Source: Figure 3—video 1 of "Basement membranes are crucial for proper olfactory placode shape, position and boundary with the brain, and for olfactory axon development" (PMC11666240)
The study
The authors use the zebrafish sly mutant, which affects Laminin γ1, a major component of basement membranes (sheets of extracellular matrix around tissues), and examine the development of the olfactory placodes (OPs), the neighbouring brain and the olfactory axons.

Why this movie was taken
It covers OP coalescence, an early stage of placode morphogenesis, in live embryos. Left panel: control; right panel: sly -/-. Tg(neurog1:GFP) labels OP and brain neurons with cytoplasmic GFP (green). Nuclei were also labelled with H2B-RFP for cell tracking, but this is not shown. Confocal time lapse, average projection, dorsal view, anterior to the top; labels mark an OP on each side of the brain. One image every 10 min, starting at 17 hours post-fertilisation; the printed clock reaches 600 min. Dotted lines outline the OPs on the last time point. The caption notes a drift of the sly recording at 170 min, which was subtracted in the tracking analysis. Scale bar 50 µm.

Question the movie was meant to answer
How do the labelled OP and brain cells move during this period in a control and in a sly mutant embryo?

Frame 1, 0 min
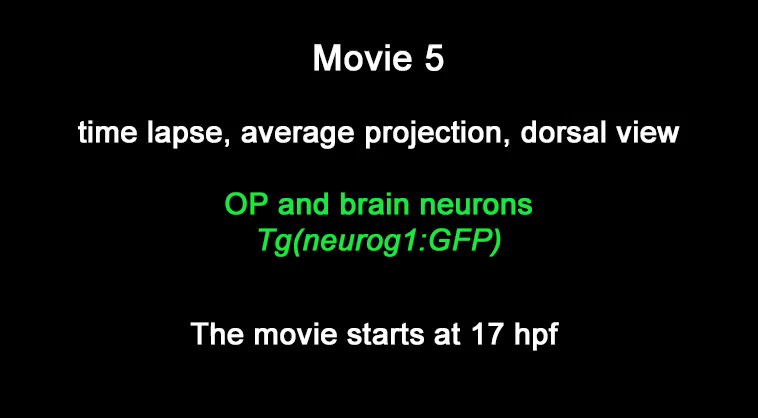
The olfactory placodes (OPs) are paired groups of ectodermal cells flanking the anterior brain, and they give rise to the olfactory neurons. In zebrafish, earlier work shows that each begins as an elongated strip of cells beside the brain. Between about 15 and 21 hpf, cells at the strip's anterior and posterior ends converge toward its centre, and cells also move laterally, away from the brain (PMC5561127). The result is a compact cluster. Some neurons lay down axons as their cell bodies move away from axon tips held at the brain surface. Neurog1-positive brain cells next door move forward at the same time, largely independently of the placode (PMC5561127).

Laminin, a trimer containing the γ1 chain, helps assemble the basement membranes around the placode and brain. Such a sheet could give cells traction, act as a barrier that keeps the two tissues apart, or mechanically couple them. Losing γ1 in sly mutants tests whether coalescence needs it, and whether OP and brain cells still move normally relative to each other. Neurog1:GFP marks neurons and their precursors in both tissues, so it reports cell position but not the matrix itself.

The opening card shows no tissue yet, only the 17 hpf start. At that stage coalescence should already be under way, but the state of either embryo cannot be judged until the first image.

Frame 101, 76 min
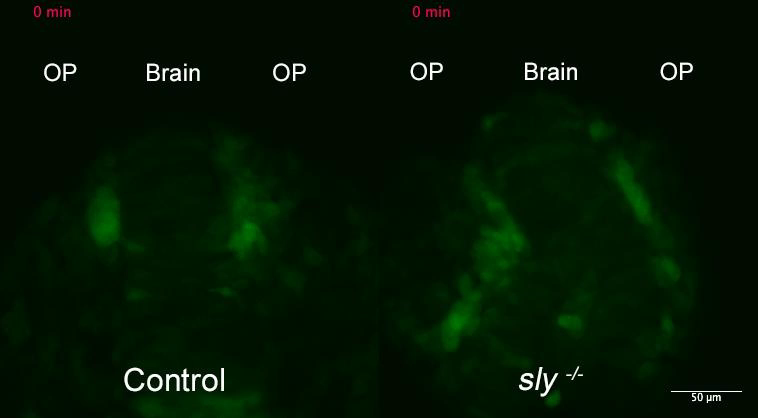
The clock reads 0 min, so this is the 17 hpf starting state rather than movement. In both embryos, cells beside the brain have already switched on neurog1, and their GFP is still weak and patchy, probably because many began expressing it recently and the protein is still accumulating. Few cells inside the brain are clearly labelled; in the control, small, transversely elongated cells behind each cluster and nearer the midline are probably early brain precursors rather than placode.

The control placode cells lie close against the brain's flanks, as a short cluster about 40 µm long on one side and a looser strip about twice that on the other. In the sly mutant, labelled cells form longer, broken lines spanning over 100 µm from front to back. Placode cells have therefore been specified and placed beside the brain without functional Laminin γ1.

The longer mutant lines could reflect delayed convergence, but slight differences in stage or tilt, or inclusion of other neurog1-positive cells such as posterior cranial neurons, could also explain them. One image cannot separate these possibilities; the movements that follow can.

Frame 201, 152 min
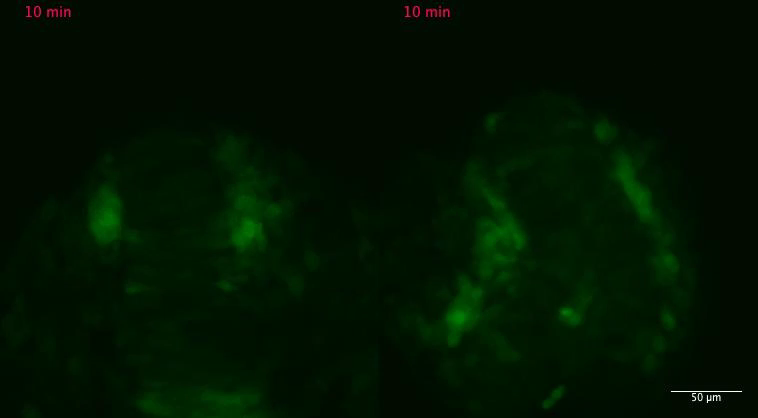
Only 10 min have passed by the clock, and the placodes have barely been remodelled in either embryo. The control's compact cluster stays against the brain, and its looser partner keeps a dense posterior group with dimmer neurog1-positive cells trailing forward. Both control clusters sit 2–3 µm further anterior, and the transverse brain-side cells behind them about 4 µm. A forward step shared by both tissues is not convergence; earlier work does report neurog1-positive brain cells moving forward at this stage (PMC5561127), but slight drift would look the same over one interval.

In the sly mutant, posterior cells beside the brain also lie about 4 µm further forward, while the frontmost cells have barely advanced. A labelled cell within the brain has moved forward by about 5 µm, so tissue-wide movement, tilt or slight drift could explain much of this. The mutant lines remain long and broken. The modest shifts fit cell movements that take hours, so they neither show nor exclude a convergence defect without Laminin γ1.

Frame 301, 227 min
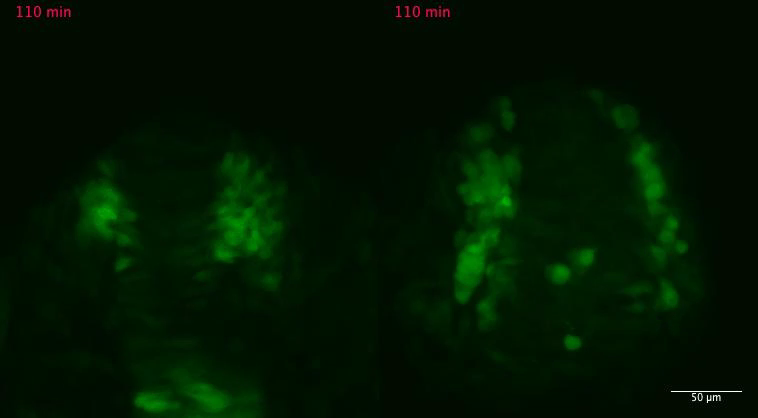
Neurog1-positive cells of the control brain move forward alongside the placodes, while GFP builds up as cells mature and more switch on the gene. Over these 100 min, small transversely elongated cells behind both clusters and nearer the midline advance about 17–21 µm and come to lie against the clusters' brain side, where more such cells appear. Their shape and medial position suggest brain neuroepithelial cells, so this is probably brain movement rather than placode convergence; earlier work describes the same forward movement of brain cells (PMC5561127). A better candidate for convergence is a dim cell behind and lateral to the broader placode, which moves about 16 µm in toward it. That placode also fills in with neurog1-positive cells and becomes denser and broader.

In the sly mutant, the two main groups on one side each move about 30–35 µm forward, gradually, but midline brain cells advance by as much or slightly more. The groups therefore gain little on each other. The opposite line advances only about 6–15 µm, so the embryo is probably also turning or tilting. The frontmost cells move only about 5–10 µm, so the lines shorten in projection, which fits some convergence without Laminin γ1 but does not prove it. In the brain, one labelled patch resolves into two rounded cells, which could be a division or two neighbours separating.

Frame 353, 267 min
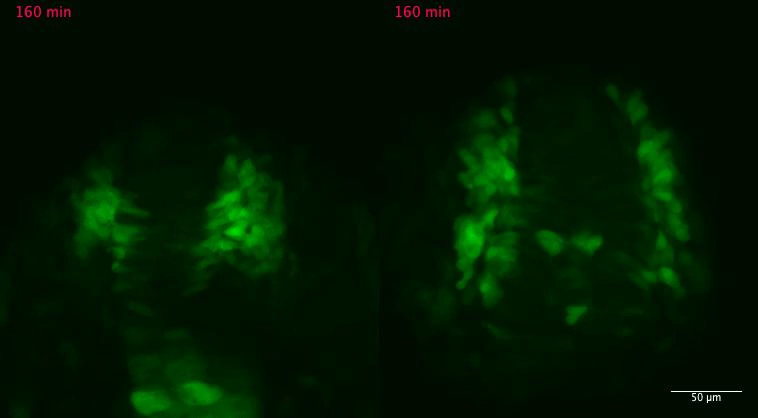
The placodes keep compacting in the control, and more neurog1-positive cells appear along the brain side of each cluster. The trailing posterior cell behind the broader placode moves about 10 µm forward and is no longer separate, and that cluster brightens and its hind edge rounds up. Pointed, transverse GFP profiles now reach in larger numbers from both clusters toward the midline, joining the few already there. They are most probably neuroepithelial cells or young neurons of the brain switching on neurog1, though placodal protrusions or early axons are possible, so the inner edge no longer safely marks the OP boundary.

In the sly mutant, posterior placode cells advance about 10–16 µm while the frontmost move only about 5 µm, narrowing gaps in both lines. This supports convergence continuing without Laminin γ1, but labelled brain cells also advance 10–20 µm, so shared tissue movement still contributes. Fainter transverse profiles appear here too. The paired brain cells change from rounded to angular and pointed, probably as they re-spread or begin extending processes.

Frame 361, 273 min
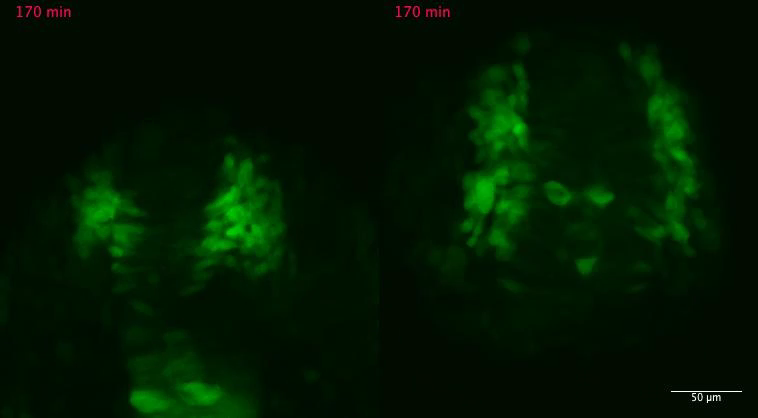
The sly mutant's placode cells have not suddenly migrated; the whole embryo has shifted. In 10 min, placode cells at both ends of the lines and labelled brain cells all move forward together by about 30–34 µm and slightly sideways. Over the previous hours, labelled cells in the mutant took about 100 min to cover such a distance, and convergence should bring the two ends together rather than carry brain and placodes along as one block. This matches the drift the caption reports at 170 min.

Relative to the brain cells, the mutant placodes keep nearly the same length and spacing, so this interval shows no measurable convergence and no evidence of failure without Laminin γ1. One brain cell now has a darker centre, possibly its nucleus, but a change in depth during the drift could reveal it.

The control clusters hold their position and shape, and the transverse neurog1-positive profiles on their brain side persist, which fits stable cells or processes rather than brief protrusions.

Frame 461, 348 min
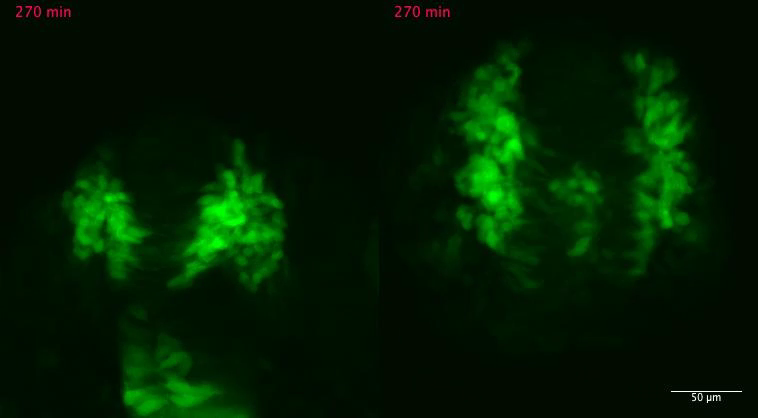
Control placodes keep condensing, but slowly. Front cells of the broader cluster settle back about 7 µm while its rear holds, and lateral cells of the smaller one move about 5 µm away from the brain. Neurog1-positive profiles on their brain side brighten into denser blocks, one a wedge pointing back toward the midline. This probably reflects brain neurogenesis beside the placode, so the growing labelled area is not simply placode expansion.

In the sly mutant, both lines shorten. Neurog1-positive cells fill the gap between the two main groups on one side. The opposite line thickens, its front cells moving back about 5 µm and its rear cells forward about 10 µm. The forward shift alone would mean little, because midline brain cells also advance 9–13 µm, but opposite movements at the two ends are what convergence predicts. Convergence without Laminin γ1 therefore looks increasingly likely, although the lines remain long.

One of the paired mutant "brain" cells moves about 20 µm from its partner's side toward the nearby line, appears round beside it at 220 min and then can no longer be told apart from it. A weakened tissue boundary could allow this, but depth overlap in the projection means entry into the placode is unproven. Its partner's outline gives way to several small profiles, and fine processes now span the gap, possibly early axons or neuroepithelial cells.

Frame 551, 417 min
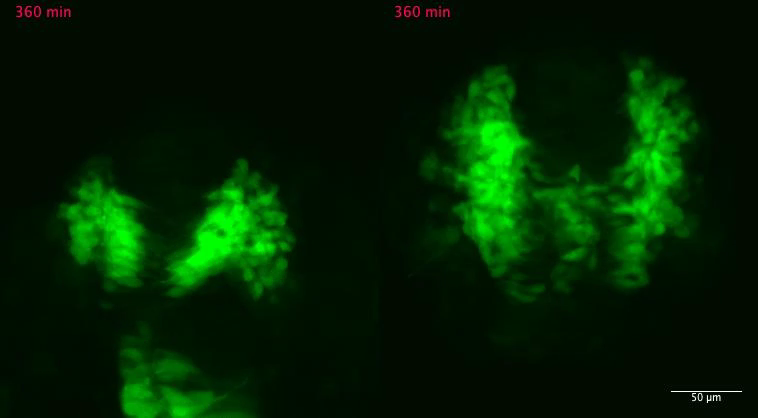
Brain neurogenesis and placode compaction now proceed together. In the control, neurog1-positive profiles on the brain side of both clusters fuse into bright, nearly continuous bands, separated from the lateral cells by a dim cleft in the smaller cluster. This probably separates brain neurons from placode. The broader cluster's front end draws back about 15 µm, but its rear and the neighbouring brain band also shift back by about 10 µm, so net shortening is small.

In the sly mutant, anterior cells converge on both sides. The front of each line moves back about 8–14 µm, while cells farther back stay within a few micrometres and midline brain cells shift back only about 3–4 µm. Both lines therefore shorten by more than shared movement explains, which supports convergence without Laminin γ1, although both remain long. The line whose groups had merged becomes a continuous, brighter column, and the other thickens.

Transverse neurog1-positive profiles increasingly bridge the mutant brain between about 310 and 360 min, gradually linking the midline cells to both lines. They could be mediolaterally elongated neuroepithelial cells or early axons; projection overlap prevents concluding that placode and brain cells mix. The control shows no comparable bridge, but tilt or depth could differ.

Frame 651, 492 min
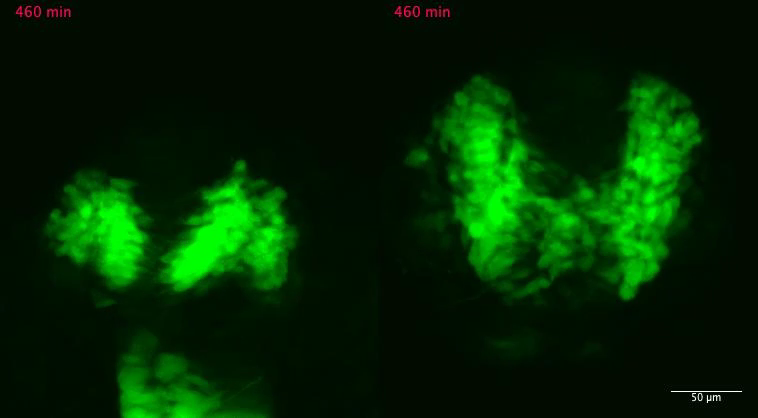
Placodes of both embryos now change mainly from side to side. In the control, lateral cells of the smaller cluster spread about 7 µm away from the brain while its brain-side band stays put, which fits the lateral movement that accompanies and follows convergence. In the broader cluster, the rear lateral edge draws slightly forward and the brain-side band brightens, leaving a clear notch between them, as expected if placode and brain neurons occupy adjoining tissues.

In the sly mutant, front cells of both columns also move about 5–11 µm away from the brain, so lateral movement does not obviously need Laminin γ1. Both fronts move back about 7–13 µm; the rears and midline brain cells move back about 5–7 µm, so only part of this is convergence. Brain neurogenesis continues: the sparse transverse bridge fills into a nearly continuous U of neurog1-positive cells and processes.

By 440–460 min, a narrow dim cleft separates the front of one mutant column from a strip on its brain side. It may mark a placode–brain boundary persisting without Laminin γ1. The full column length therefore probably includes brain cells and overestimates placode length.

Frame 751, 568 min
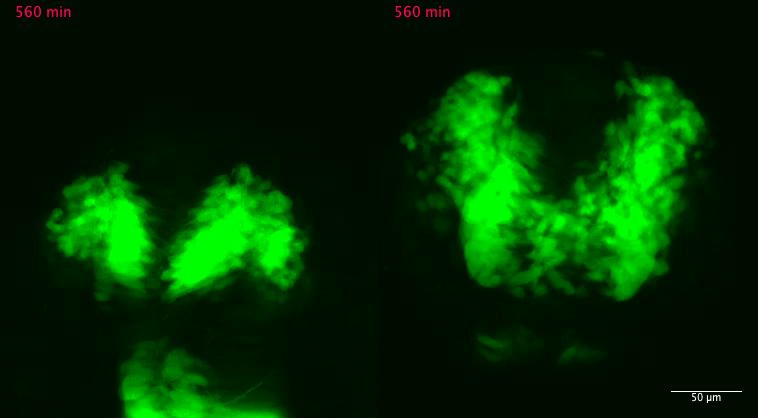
Brain neurogenesis now makes the two tissues easier to tell apart in both embryos, because maturing brain neurons accumulate more GFP than many placode cells. In the control, the brain-side bands brighten while lateral placode cells keep a rounded group on each side. The broader placode extends about 7 µm farther from the brain, without obvious further front-to-back shortening, so lateral movement or outward growth now dominates.

In the sly mutant, the rear, brain-side part of one column becomes a bright block, while its dimmer front broadens away from the brain over these 100 min. This probably resolves part of the column into a brain territory and a more anterior, lateral placode, supporting my earlier suspicion that total column length overestimates placode length. Short neurog1-positive profiles also thicken the brain side of both columns. The front cleft becomes less continuous, but projection overlap could close it, so cell mixing is unproven. Broad placode assembly thus appears to proceed without Laminin γ1, while local boundary defects remain possible.

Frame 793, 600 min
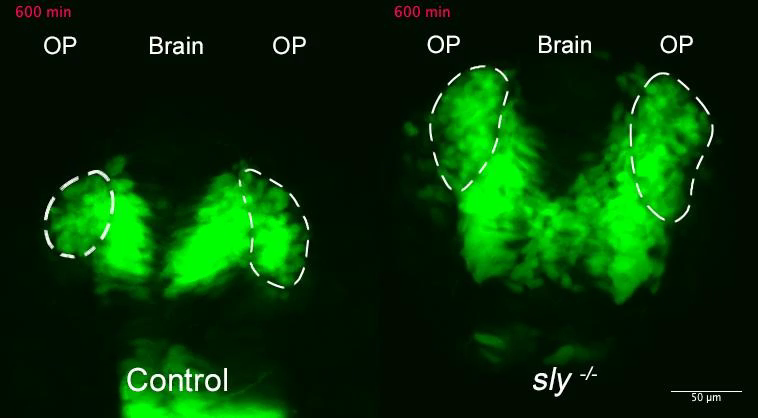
Neither placode migrates appreciably over these last 40 min; the clearest change is continued brain neurogenesis. In the sly mutant, neurog1-positive transverse profiles multiply along the brain side of both columns and the bridge between them fills in further, while the control's clusters hold their shape.

The authors' outlines confirm that the control placodes are the lateral groups and the bright bands are brain. They likewise assign much of the mutant columns' rear and inner edge to brain, so only the cells inside the outlines measure placode convergence.

Placodes therefore assemble as distinct groups without Laminin γ1, but the outlined mutant placodes are longer, about 90 and 105 µm against 60 and 85 µm, and lie further forward relative to the labelled brain. Followed back to 110 min, the territories now outlined shortened by roughly 40% in the mutant and 30% in the control, whereas the mutant's brain territories did not shorten. The extra length thus probably reflects a longer start rather than failed convergence, although tilt and stage also differ. With one embryo each, tracks of individual nuclei are needed to separate placode from brain movement and to test their boundary.

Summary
Olfactory placode neurons gather into compact clusters beside the brain as brain neurons differentiate alongside them. At 0 min, neurog1-positive cells already flank the brain in both embryos: a short cluster and a looser strip in the control, long broken lines in the sly mutant. By 110–160 min, a trailing posterior cell joins the control's broader cluster and gaps in the mutant lines narrow, although shared tissue movement accounts for much of the mutant's forward shift. At 170 min the whole mutant shifts, which is drift.

A few brain-side cells are labelled from the start of the control, and more appear on the brain side of both embryos' placodes by 110–160 min. Between 260 and 460 min they form bright bands in the control and, in the mutant, a U of cells and processes bridging the brain. Meanwhile front cells move back in both embryos, and from about 360 min placode cells in both mainly extend laterally. By 600 min, both embryos have a distinct placode on each side. The mutant placodes are longer and lie further forward relative to the labelled brain. Basement membranes could guide, couple or separate these tissues, but the movie does not show the matrix.

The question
The movie answers this partly. In the control, transverse, probably brain, cells move forward about 20 µm behind the clusters (10–110 min), front placode cells move back about 15 µm, partly with their surroundings (260–360 min), and lateral cells move about 7 µm away from the brain (360–460 min). In the mutant, gaps close (110–160 min), both fronts move back 8–14 µm while rear cells nearly hold (260–360 min), and front cells of both placodes move 5–11 µm away from the brain (360–460 min). Followed back from the outlines to 110 min, placode territories shorten by about 40% in the mutant and 30% in the control. Both convergence and lateral movement therefore proceed without functional Laminin γ1. Most later brain cells appear in place as GFP accumulates, so their movements are poorly resolved. Longer mutant placodes probably reflect a longer start, but stage, tilt and drift also differ. Speeds, directions and cell mixing need nuclear tracks from several embryos.

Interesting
First, the mutant's neurog1-positive brain cells form a continuous bridge by 460 min, while the control's bands stay separate. Laminin loss might alter brain shape or neuron position. The difference is clear here, but its cause is uncertain, because tilt or depth could produce it. Matched optical sections with a neuroepithelial marker in several siblings would test this.

Second, a few isolated, rounded cells lie inside the mutant brain at 110 min and become angular by 170 min; one later seems to approach the placode. They could be early neurons, divided cells or cells crossing a weakened boundary. Crossing is a low-confidence reading. Photoconverting single cells and following them in three dimensions would test it.

Third, a labelled cell or small group lies outside one mutant placode, on its lateral side, from about 350 min, and moves roughly 30 µm forward and outward by 600 min. It is already separate when it becomes clear, so detachment was not seen; it may have left for lack of matrix attachment, or be another neurog1-positive cell type. Confidence is low. Lineage tracing with placode markers, and restoring laminin, would distinguish these.

